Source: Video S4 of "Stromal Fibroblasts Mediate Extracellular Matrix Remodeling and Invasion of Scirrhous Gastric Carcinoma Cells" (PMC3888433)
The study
The authors culture human scirrhous gastric carcinoma (SGC) cells and stromal fibroblasts from SGC tissue, separately or together, on a thick layer of Matrigel (3D culture), and ask how the two cell types behave together and what they do to the extracellular matrix.

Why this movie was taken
It is the coculture member of a set of three; the other two show each cell type cultured alone. 44As3 SGC cells (no fluorescent label mentioned; seen only in the grey transmitted-light image) are plated with CaF37 fibroblasts (CellTracker Green, a dye that marks the whole cell). Red dots are fluorescent polystyrene microbeads, 1.0 µm in diameter, mixed into the Matrigel so that bead displacement reports displacement of the matrix. No drug is mentioned. Single panel, overlay of grey, green and red. One frame every 5 min for 8 h 45 min (105 frames); time between plating and the first frame not stated. No scale bar or clock.

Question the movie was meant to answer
When the two cell types are cultured together, do the beads in the matrix move, and if so how far, in which direction and where relative to the cells?

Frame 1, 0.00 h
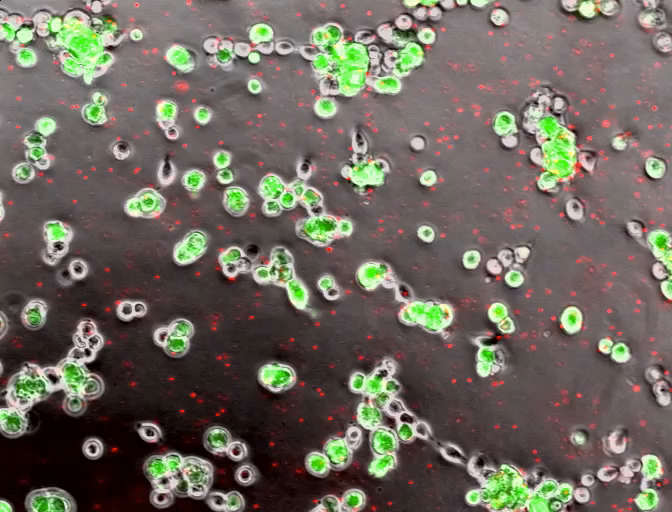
Two cell types that meet in the stroma of scirrhous gastric cancer, 44As3 carcinoma cells and CaF37 fibroblasts, share a thick bed of Matrigel, a soft basement-membrane gel rich in laminin and collagen IV. In other soft gels, fibroblasts grip the matrix through integrins and pull on it with actomyosin; the matrix transmits that force and can reposition or guide neighbouring cells. The embedded beads will show whether this coculture does the same: beads drawn toward cells would indicate traction, whereas scattered jitter or uniform drift would not.

The cells are already associating but have barely spread. Most CellTracker-labelled fibroblasts are round, alone or packed into compact clumps, although one has elongated and sends a thin process into open gel. Unlabelled cells, presumably carcinoma cells, sit against many of these clumps. Some have become spindle-shaped, and a file of them links two fibroblast-containing groups, so contact and polarization probably began before filming.

Beads are scattered through the cell-free matrix, the baseline for measuring displacement. Several lie on or beside clumps, where they may have been pulled in earlier, stuck to cells or simply overlap them in projection. A single frame cannot show whether the matrix is under tension.

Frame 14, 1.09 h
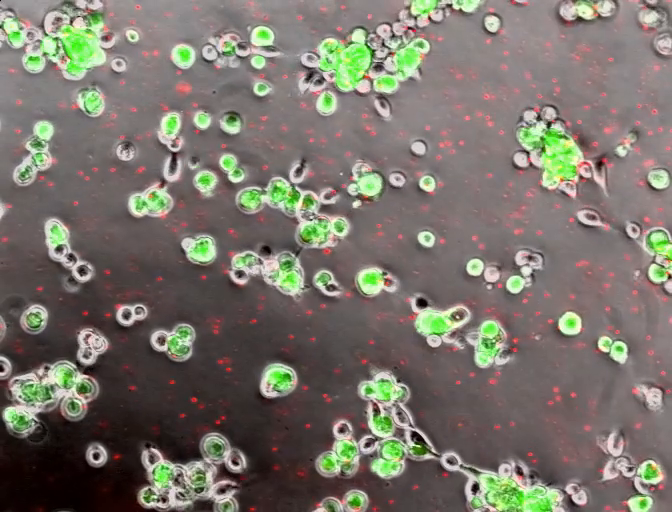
The coculture is reorganizing through local aggregation and polarization. On the large fibroblast-carcinoma cluster, a neighbouring labelled fibroblast has been drawn in and the cluster has shortened, while pointed, unlabelled cells now extend from its base toward the next group. An elongated fibroblast elsewhere has lost its thin process and packed against its clump, and other small groups have become rounder. Adhesion and cortical actomyosin tension would explain this compaction.

The connections between groups turn over. One file of cells has broken, with some members now against a clump, whereas the lower file has been drawn into long spindles joined by thin, straight processes. A fibroblast at its end has become pointed along the same line, suggesting tension through the bridge, carried by the cells, the gel beneath, or both.

Most beads in open gel shift by only about a quarter of a cell diameter, largely the same way, as isolated round cells do, which could be drift. The lower bridge is the exception: beads on its left move toward it by about half a cell diameter, and those on its right move slightly the opposite way. That is a first, weak sign that this bridge pulls on the matrix.

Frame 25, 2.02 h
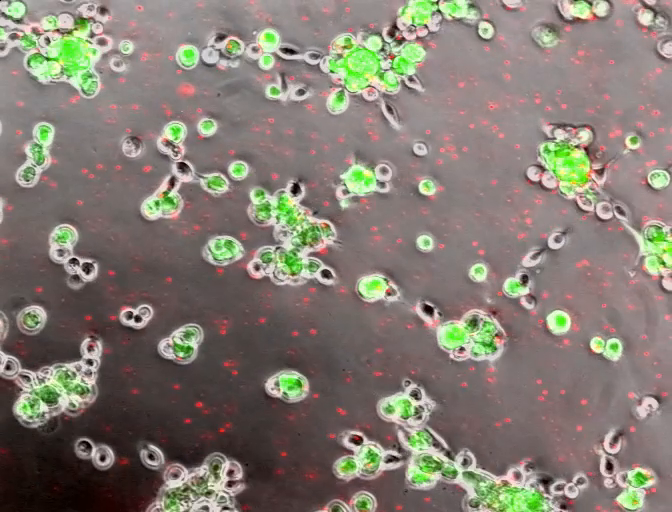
The coculture is moving from many small groups toward fewer aggregates linked by tense-looking bridges. Two fibroblast-containing groups merge and round into one aggregate, while the scattered central clumps close their gaps into a nearly continuous mass. A nearby isolated clump moves toward that mass and becomes pointed, which suggests directional pulling or migration.

Along the lower bridge, the upper groups approach the large cluster and the long spindles give way to a shorter, thicker cord containing labelled cells. Shortening fits actomyosin contraction, though active crawling along the bridge could also bring groups together. New files of polarized, unlabelled cells, probably carcinoma cells, connect other groups, and at the far right a labelled cell has sent a tapering process into one file.

The shortening lower cord takes the matrix with it. Beads on its left move toward it by more than a cell diameter, while those on its right move the opposite way by about a third as much. Drift cannot produce opposite motion on two sides of one structure, so this is traction on the gel. Elsewhere most beads move less than half a cell diameter, and isolated round cells left and right of centre shift modestly inward.

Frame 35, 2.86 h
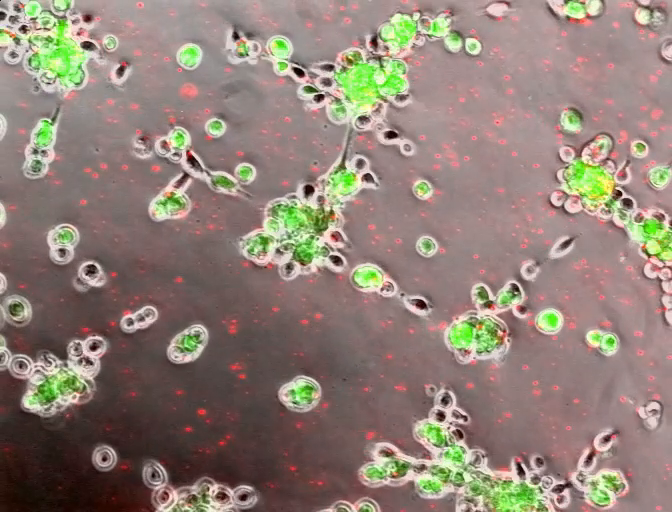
The aggregates are fusing and reaching toward one another, and the matrix moves with them. Two fibroblast-containing clumps join the central mass from different sides. As the upper one joins, it sends out a straight, tapering process that spans the gap to the upper cluster, which has itself shifted toward it. A labelled file at left similarly extends a process toward the upper-left cluster. At right, two clusters draw together as the spindle bridge between them becomes a short cellular cord. Bridges also fail: the file near the lower centre-right breaks, its labelled cells pulling in to the adjacent aggregate and leaving one spindle behind.

Beads around the upper cluster move with it toward the central mass, and beads below and left of that mass move up toward it, each by about a cell diameter. The two groups are therefore drawing gel together from opposite sides while the process between them is still forming. Beads also keep converging on the lower multicellular cord, and round, unspread cells left and right of centre drift inward as if carried by the gel. This is traction, probably actomyosin-driven; which cell type generates it remains unresolved.

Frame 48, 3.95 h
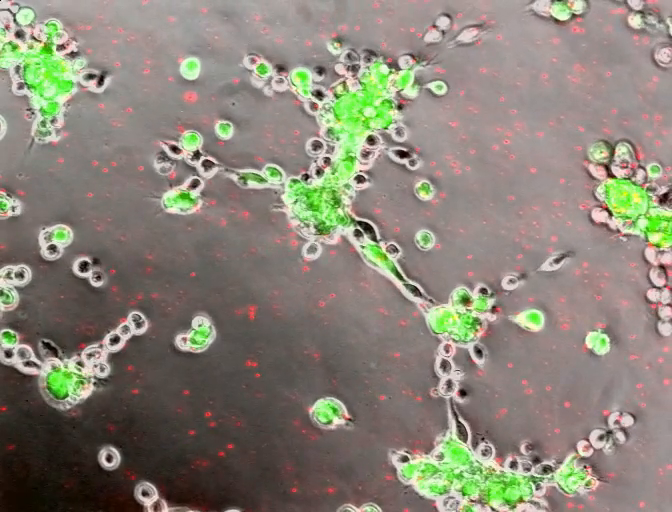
The separate aggregates are now joining into one connected, contractile network. The straight process between the upper cluster and the central mass has become a short, thick cord packed with labelled fibroblasts as the two groups draw closer, consistent with actomyosin shortening plus cells moving into the bridge. On the left of the central mass, a fibroblast-containing file reaches it with a thin process. On the opposite side, a fibroblast stretches into a spindle between unlabelled cells, completing a bridge to the lower-right aggregate, which shifts toward the centre. That aggregate then links to the lower cord through a file of unlabelled cells, presumably carcinoma cells, so both types probably form the connections.

The gel is hauled toward the new cord from both ends: beads around the upper cluster move down, and beads below and left of the central mass move up, each by about two cell diameters and faster than before. A conspicuous bead patch near the upper left moves only about a third of a diameter. This uneven movement supports force transmission through the gel. A lone fibroblast beside the lower-right aggregate becomes pointed and approaches it; beads near it also move that way, so gel movement and active crawling could both contribute.

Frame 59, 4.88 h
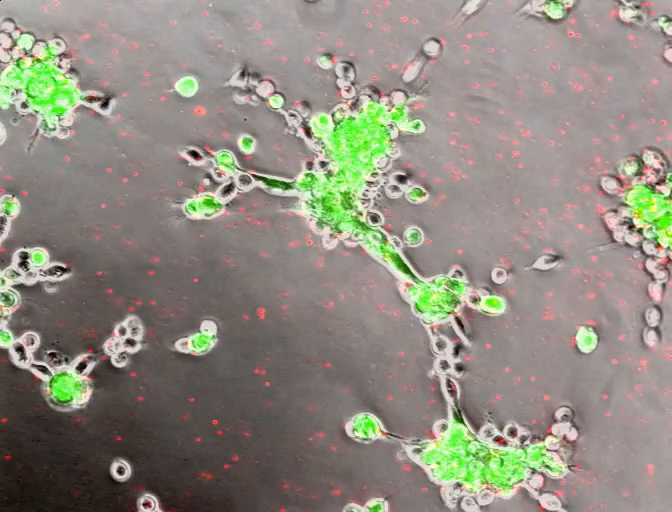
The network is now contracting as one structure. The upper cluster sinks into the central mass until the cord between them is a broad, fibroblast-packed neck. The bridge to the lower-right aggregate shortens and thickens as labelled cells fill it, drawing that aggregate inward. The lower cord also compacts, consistent with sustained actomyosin tension within and between cells.

New connections form at the edges. A round fibroblast clump below the centre lengthens a thin process toward the lower cord, whose nearest corner draws out to meet it. The clump travels about two cell diameters, farther than the beads around it, so it is probably pulled directly as well as carried by gel. The lone pointed fibroblast reaches the lower-right aggregate. Not all attempts hold: an unlabelled spindle nearby reaches toward this aggregate, then retracts and rounds up.

Some round, unspread cells on both sides of the network move inward, the nearest on the left farthest, while more distant ones on the left move mostly downward. The upper-left bead patch, nearly still before, now shifts down and inward by about a cell diameter. Opposing movement that weakens with distance fits gel being pulled in rather than drift. The right-hand cluster instead moves outward with the beads beside it, probably pulled by a neighbour outside the view.

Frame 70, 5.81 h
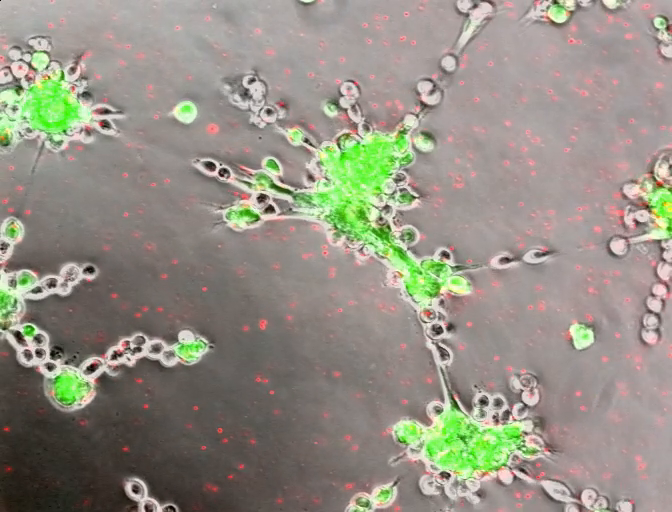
The network is fusing into denser masses while recruiting cells along new lines of tension. The upper cluster's broad neck disappears into the central mass, and the lower-right aggregate is hauled in on a shorter, thicker fibroblast cord. The round clump beside the lower cord docks as its connecting process shortens, consistent with sustained actomyosin contraction.

Unlabelled, presumably carcinoma, cells are active bridge builders. Between the lower-right aggregate and right-hand cluster, a rounded cell stretches again and lines up with a spindle. Other files link the left-hand clumps and extend from the upper cluster toward a spindle outside it, suggesting that strained gel or cell contact guides alignment.

The upper-left bead patch and its neighbouring unspread fibroblast both move downward, but only the patch clearly shifts toward the central mass. A patch in the gap below that mass, which had been moving toward the network, now slides straight down, away from the mass and not directly at the lower cord; a puller below the view is possible. Beads under the lower cord meanwhile move up toward the centre. Such differing paths favour several competing pulling centres over uniform drift, though which cell type dominates remains unclear.

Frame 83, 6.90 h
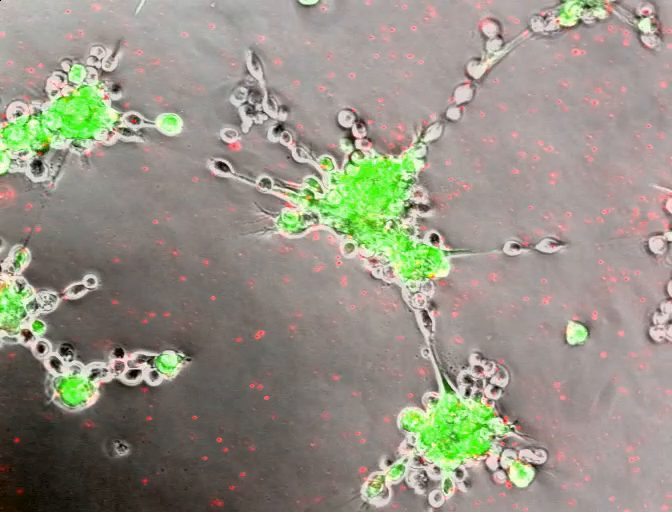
The network keeps contracting, but neighbouring aggregates now compete for the same cells. The central mass and lower-right aggregate pull together until their fibroblast cord becomes a broad neck, while the lower cluster rounds up and recruits a labelled cell and its unlabelled neighbours from below. Sustained actomyosin tension, with cell-cell adhesion, probably drives this compaction. A mixed file completes the bridge from the upper cluster to a fibroblast-containing group at upper right: round, unlabelled cells, presumably carcinoma cells, lead to a faintly labelled, stretched cell that spans the far half.

The upper-left cluster merges with an incoming clump and advances inward. The nearby lone fibroblast moves back toward that cluster by about a cell diameter and becomes linked to it through an unlabelled cell, while beads around it and the adjacent bead patch move the other way, toward the central mass. The fibroblast is therefore probably held by the cell contact and not simply carried by gel. Beads farther down at left move downward, while those under the lower cluster move up and leftward and those at far right move toward the retreating right-hand cluster, so several pulls, not drift, shape the field.

Bridges remain provisional: a left-hand file breaks, then its detached pair elongates and reconnects. The right-hand cluster retreats, widening the gap to its approaching spindles.

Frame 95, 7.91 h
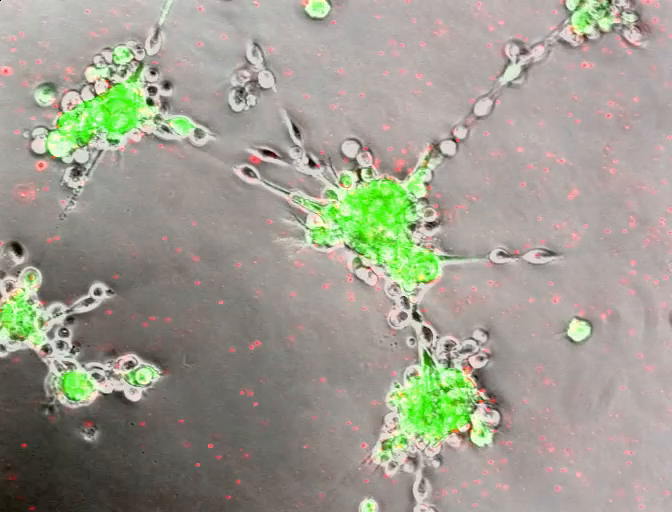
The network is tightening around the central mass, pulling gel along with its aggregates. The upper-left cluster advances inward as one body by nearly three cell diameters, and a round labelled cell and a bright bead behind it follow without visible connections. A bead patch farther from the cluster moves the same way, but only about half as fast. Motion that is strongest beside the cluster supports matrix deformation by traction over drift, though that bead could be attached to cell material. A second pull also acts on this cluster: a faintly labelled process from beyond the view meets an unlabelled cell at its upper corner, which draws out toward it.

The lower cluster rises toward the central mass as their bridge shortens and a labelled fibroblast process in it thickens, consistent with actomyosin contraction. The former lower-right aggregate now sinks into the central mass.

Bridges fail and are repaired. The upper-right file opens, then closes with a labelled cell among unlabelled ones. An unlabelled spindle briefly spans the gap to the upper-left cluster's leading fibroblast before the link thins. The detached left-hand pair loses and regains contact again. Both cell types probably maintain the network, while the main force generator remains unresolved.

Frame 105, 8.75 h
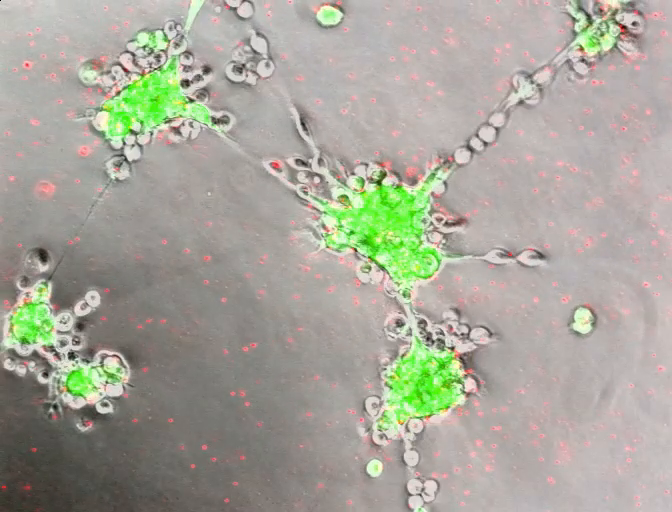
The network pulls its outer aggregates in further, and fibroblasts increasingly seem to carry the tension. The upper-left cluster moves about three cell diameters, mainly toward the central mass, as a thin, straight strand tightens between its leading fibroblast and the central spindles. Its path tilts upward, however: its upper corner sharpens onto a labelled process that runs out of view, so it is pulled two ways. Behind it, a thin strand lengthens to a pointed fibroblast-containing clump at left; this could be a cell process, retraction fibre or stretched matrix.

The beads support traction through gel: a bead just behind the advancing cluster moves about three cell diameters, the patch farther back less than half as far, and much of the open gel below hardly at all. An unattached round fibroblast below the lower cluster rises with the beads around it.

The bridge to that cluster is now a taut, labelled process, and the central mass draws into corners facing its bridges. Many unlabelled, presumably carcinoma, cells round up along these lines, as does the left-hand pair. Fibroblasts are therefore probably the main pullers, with carcinoma cells partly carried along. In the companion cultures at this stage, beads move about seven times more slowly with fibroblasts alone and about fourteen times more slowly with carcinoma cells alone, so fibroblasts seem to pull this strongly only in company.

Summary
Fibroblasts and 44As3 carcinoma cells build a contractile network on Matrigel, most likely by adhering, linking at a distance and pulling through actomyosin. At 0 h both types are mostly round, singly or in small mixed groups. By 2 h neighbouring groups have merged, spindle-shaped cells bridge some gaps, and the shortening lower cord already draws in the gel on both sides. Between about 3 and 5 h fibroblast-rich cords join the upper cluster, the central mass and the lower-right aggregate; unlabelled files, presumably carcinoma cells, extend the chain to the lower cluster. The cords then shorten and thicken until, by about 8 h, these upper aggregates have become one mass. By 8.75 h that mass has corners facing its bridges, and the lower and upper-left clusters have drawn closer to it, the latter also pulled by a labelled process from beyond the view. Bridges broke and reformed throughout. Unspread cells and beads shifted with nearby aggregates, so the gel probably transmits force between groups not yet in contact. Matrigel yields at stresses within the range cells exert (PMC6834294), which fits such large movement.

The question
Yes, the beads move, and far. Typical bead speed rises from about a quarter of a cell diameter per hour at first to about one per hour after 7 h. Beads followed almost throughout travel about five cell diameters (most between two and nine); the upper-left patch covers about two by 4.88 h and five by 6.90 h. Beads converge where aggregates close on one another and travel with a moving aggregate, rather than simply heading for the nearest cells. Movement is usually largest beside aggregates and weaker in open gel. Beads in the gap below the central mass first move toward the network, then slide down and slightly away. Opposite motion on two sides of a cord, and of upper and lower beads, rules out drift as the main cause. In the companion cultures, beads followed as long move about one cell diameter with fibroblasts alone (up to about three near aggregates) and about half with carcinoma cells alone, so strong remodelling needs both. Fibroblasts are the likelier pullers, but nothing here reports force in either cell type, the fields differ in cell number and layout, and some beads may be cell-attached.

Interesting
1. Labelled fibroblasts end up in solid cores with unlabelled cells around the rim, clearest at 6.90 and 8.75 h. The companion coculture with both types labelled shows the same sorting, with carcinoma cells outside, so I am fairly confident. Fibroblasts may cohere or contract more strongly. Perturbing cadherins or myosin II would test it; with a ROCK inhibitor, a companion coculture still forms bridges but keeps an open mesh, whereas its control condenses into a compact mass.

2. Unlabelled cells switch between spindle and round shapes along bridges, and some broken bridges reform. Carcinoma cells may respond to changing tension, or ride on fibroblast processes or aligned matrix. The shape changes are clear, the cause is not. Laser-cutting bridges while imaging membranes and laminin would separate these.

3. Bead signal overlaps the fibroblast masses, including late in the movie. Contraction may gather matrix into them, or cells may bind or engulf beads; simple overlap also fits, and some was present at 0 h, with no steady rise later. Confidence is low. Labelled laminin, confocal sections and an uptake inhibitor would distinguish these.

